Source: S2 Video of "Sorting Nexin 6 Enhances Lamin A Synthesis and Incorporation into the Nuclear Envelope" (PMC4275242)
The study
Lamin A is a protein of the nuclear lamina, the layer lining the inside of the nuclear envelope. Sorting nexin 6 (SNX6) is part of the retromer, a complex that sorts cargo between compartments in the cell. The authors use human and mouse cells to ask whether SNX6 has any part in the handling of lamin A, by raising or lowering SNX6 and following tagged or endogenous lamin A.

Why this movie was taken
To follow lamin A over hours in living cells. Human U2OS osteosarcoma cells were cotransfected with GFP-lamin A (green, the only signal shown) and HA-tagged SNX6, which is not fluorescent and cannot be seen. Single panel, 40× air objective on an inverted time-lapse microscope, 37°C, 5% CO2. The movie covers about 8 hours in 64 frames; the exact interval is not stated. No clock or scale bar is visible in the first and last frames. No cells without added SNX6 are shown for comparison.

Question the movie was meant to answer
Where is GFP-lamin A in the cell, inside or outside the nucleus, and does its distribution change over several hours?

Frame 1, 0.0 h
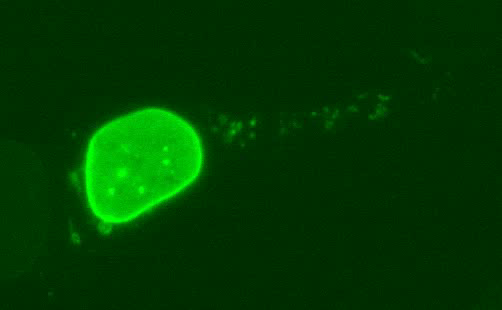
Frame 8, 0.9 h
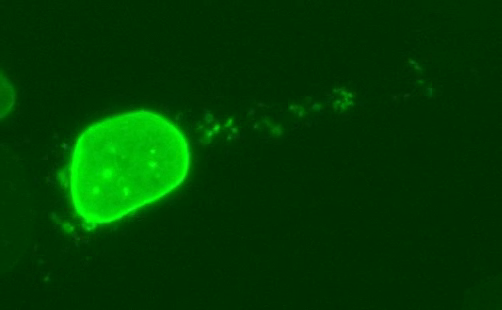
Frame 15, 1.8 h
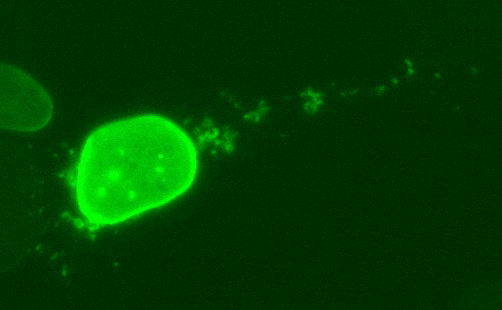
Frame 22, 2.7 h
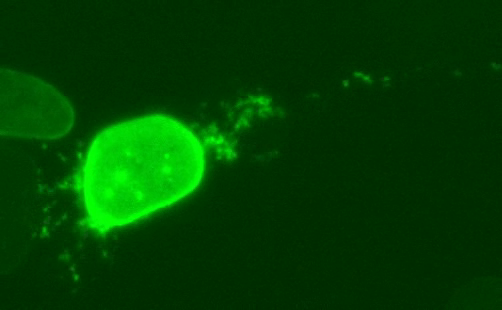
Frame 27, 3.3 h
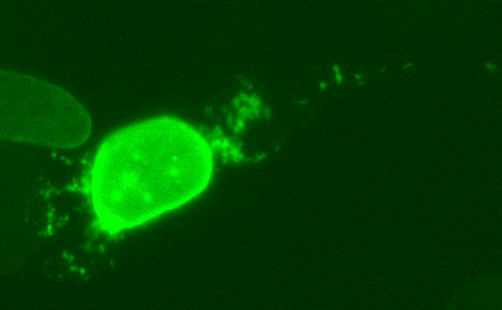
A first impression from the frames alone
Extranuclear GFP-lamin A pool grows about tenfold while the nucleus keeps an intact lamina. Seen: at 0 h the cell holds a few dim puncta outside the nucleus (about 4% of signal in my earlier measurement). By 5.7 h it holds dense bright masses (about a quarter, inflated by nuclear saturation). A cluster still isolated in the extension brightens two- to threefold before meeting the large clusters, so packing alone does not explain the rise. The neighbouring nucleus dims slightly, so lamp or gain changes are unlikely. Known: lamin A normally enters the nucleus soon after synthesis. Inference: in this interphase cell, new lamin A is being diverted into, retained in, or not cleared from a cytoplasmic compartment while nuclear lamin A also appears to rise. This could be saturated import, membrane trapping of unprocessed prelamin A, slowed lysosomal clearance, or a real trafficking route. The background mentions no such growth.

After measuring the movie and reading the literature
In one cell, outside lamin A grows
In the one cell filmed, lamin A (a nuclear scaffold protein) recorded outside the nucleus increases roughly four- to six-fold over about six hours while the nucleus also brightens slightly, so the movie does not by itself show the outside protein moving in, as its caption says; the cause is untested.

What the claim needs first: a synthesis block, a film without SNX6, unsaturated z-stacks and more cells. None exists here, so the cause is untested and the result rests on 1 cell in 1 movie. S1, the only other movie, could not test it.

The cell begins with a clean nuclear rim and a scatter of dim lamin A puncta along its extension and beside the nucleus. By 5.7 h it carries dense, partly saturated masses at both nuclear poles. Halo-subtracted signal outside rises 6.3-fold from frame 1 to 46, from about 6% to 23% of the cell's signal; a second method gives 4- to 6-fold. Tenfold is not supported. Compression may hide faint puncta in frame 1; from frame 5 the second method gives only about 3-fold.

Packing is not the whole story. Two of two tracked clusters rise 2.6- and 3.1-fold in fixed apertures while travelling inward, though neighbours may have entered them. On the other side, puncta appear where there were few. Against this, the far extension shows no net rise until after frame 28. Background is steady and one dim nucleus varies by 16%, far too little to explain the growth. Focus and thickening cannot be excluded from one plane.

The nucleus brightens modestly: away from the masses its interior rises 27% and its rim 16% by frame 46, then both stay flat. Part of this could be glare or gain. Outside and inside rise together. Later, measured outside signal falls as masses press onto the nucleus and clip, and clean nuclear signal does not gain; overlap and saturation weaken that late test.

The source uses this movie as its example of lamin A shuttling in: Fig 5 and the S2 legend say extranuclear lamin A 'progressively incorporated'. Fig 5's panels themselves show more outside signal with time, and its last two look by eye out of order. The movie does not refute import: import hidden by faster synthesis fits, and the paper has separate flow-cytometry and Ran evidence. The movie alone does not show it.

The likeliest cause is ordinary: continued expression of a transfected lamin, the excess collecting in the cytoplasm and swept inward as the extension retracts. The paper reports that SNX6 raises lamin A and its extranuclear share, and that about a fifth of cells show it without added SNX6. Cytoplasmic lamin aggregates are known from prelamin A build-up and mutant lamins. What is left as new is the measured growth in one live cell. Saturated import, poor clearance and SNX6 retention cannot be separated.

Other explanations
(1) Focus, cell thickening or material entering the plane, about 0.2. FOR: cell retracts, intranuclear spots blur, single plane. AGAINST: fixed-aperture sums rise with peaks; low-NA widefield should roughly conserve integrated signal (inference). 
(2) Inflow from outside the field plus packing, about 0.08. FOR: puncta enter at the right edge; far extension flat to frame 28. AGAINST: entering puncta are dim; left side grows eightfold. 
(3) Net transfer from cytoplasm to nucleus (authors' reading) as the dominant process, about 0.06. FOR: puncta move to the nucleus and it brightens; late extranuclear fall. AGAINST: the outside pool grows during the nuclear rise, and in the late fall clean nuclear signal is flat, though saturation and overlap weaken that late test. Import masked by faster synthesis is NOT excluded. 
(4) Autofluorescent lysosomes or light stress, about 0.06. FOR: retraction in a repeatedly lit cell, one channel. AGAINST: similar puncta are antibody-positive in fixed cells of the paper; no comparable masses evident around dim neighbours. 
Saturated import, slow clearance and unprocessed prelamin A are sub-versions of the main reading that this movie cannot separate.

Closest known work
Nearest: PMC4275242 (source, opened): SNX6 raises lamin A protein and its extranuclear fraction; same movie. It states movement into the nucleus and does not state growth outside. 
Nearest outside the source: PMC2878336 (opened, passages): lamin A/C cytoplasmic aggregates in mitotic and early-G1 Saos-2 cells when prelamin A builds up under lopinavir, gone about 7-15 h after washout. Same: cytoplasmic lamin A masses changing over hours; differs: drug, mitosis link, fixed cells. 
PMC4440730 (opened, passages): mutant lamin C aggregates in fly muscle cytoplasm, wild type stays nuclear; fixed tissue. 
PMC4916894 (opened, passages): GFP tag or high expression may promote prelamin A clumps, but in nucleoplasm and with farnesylation inhibitor. 
PMC13327547 (opened, passages): live U2OS with GFP-progerin; foci grow at the nuclear envelope. 
PMC8642518 (opened, one passage; otherwise abstract): overexpressed lamin variants aggregate. 
Left as new: only a measured time course, in one live cell, of the extranuclear pool growing where the caption describes incorporation. The papers I opened, in the passages read, do not give such a course; the search was not exhaustive.

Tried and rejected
First segmentation excluded real puncta and let the late nucleus mask swallow masses; replaced by checks. One run gave no output and one crashed. Large lamp/gain drift rejected by steady background and dim nuclei; a drift up to about 16% is not excluded. The frame 37-38 jump is a movement step, not a brightness step: 362k to 393k in the a check mask, nuclear median unchanged at 181. Tenfold rejected. S1 colour counts too small and viewpoint-dependent to use.

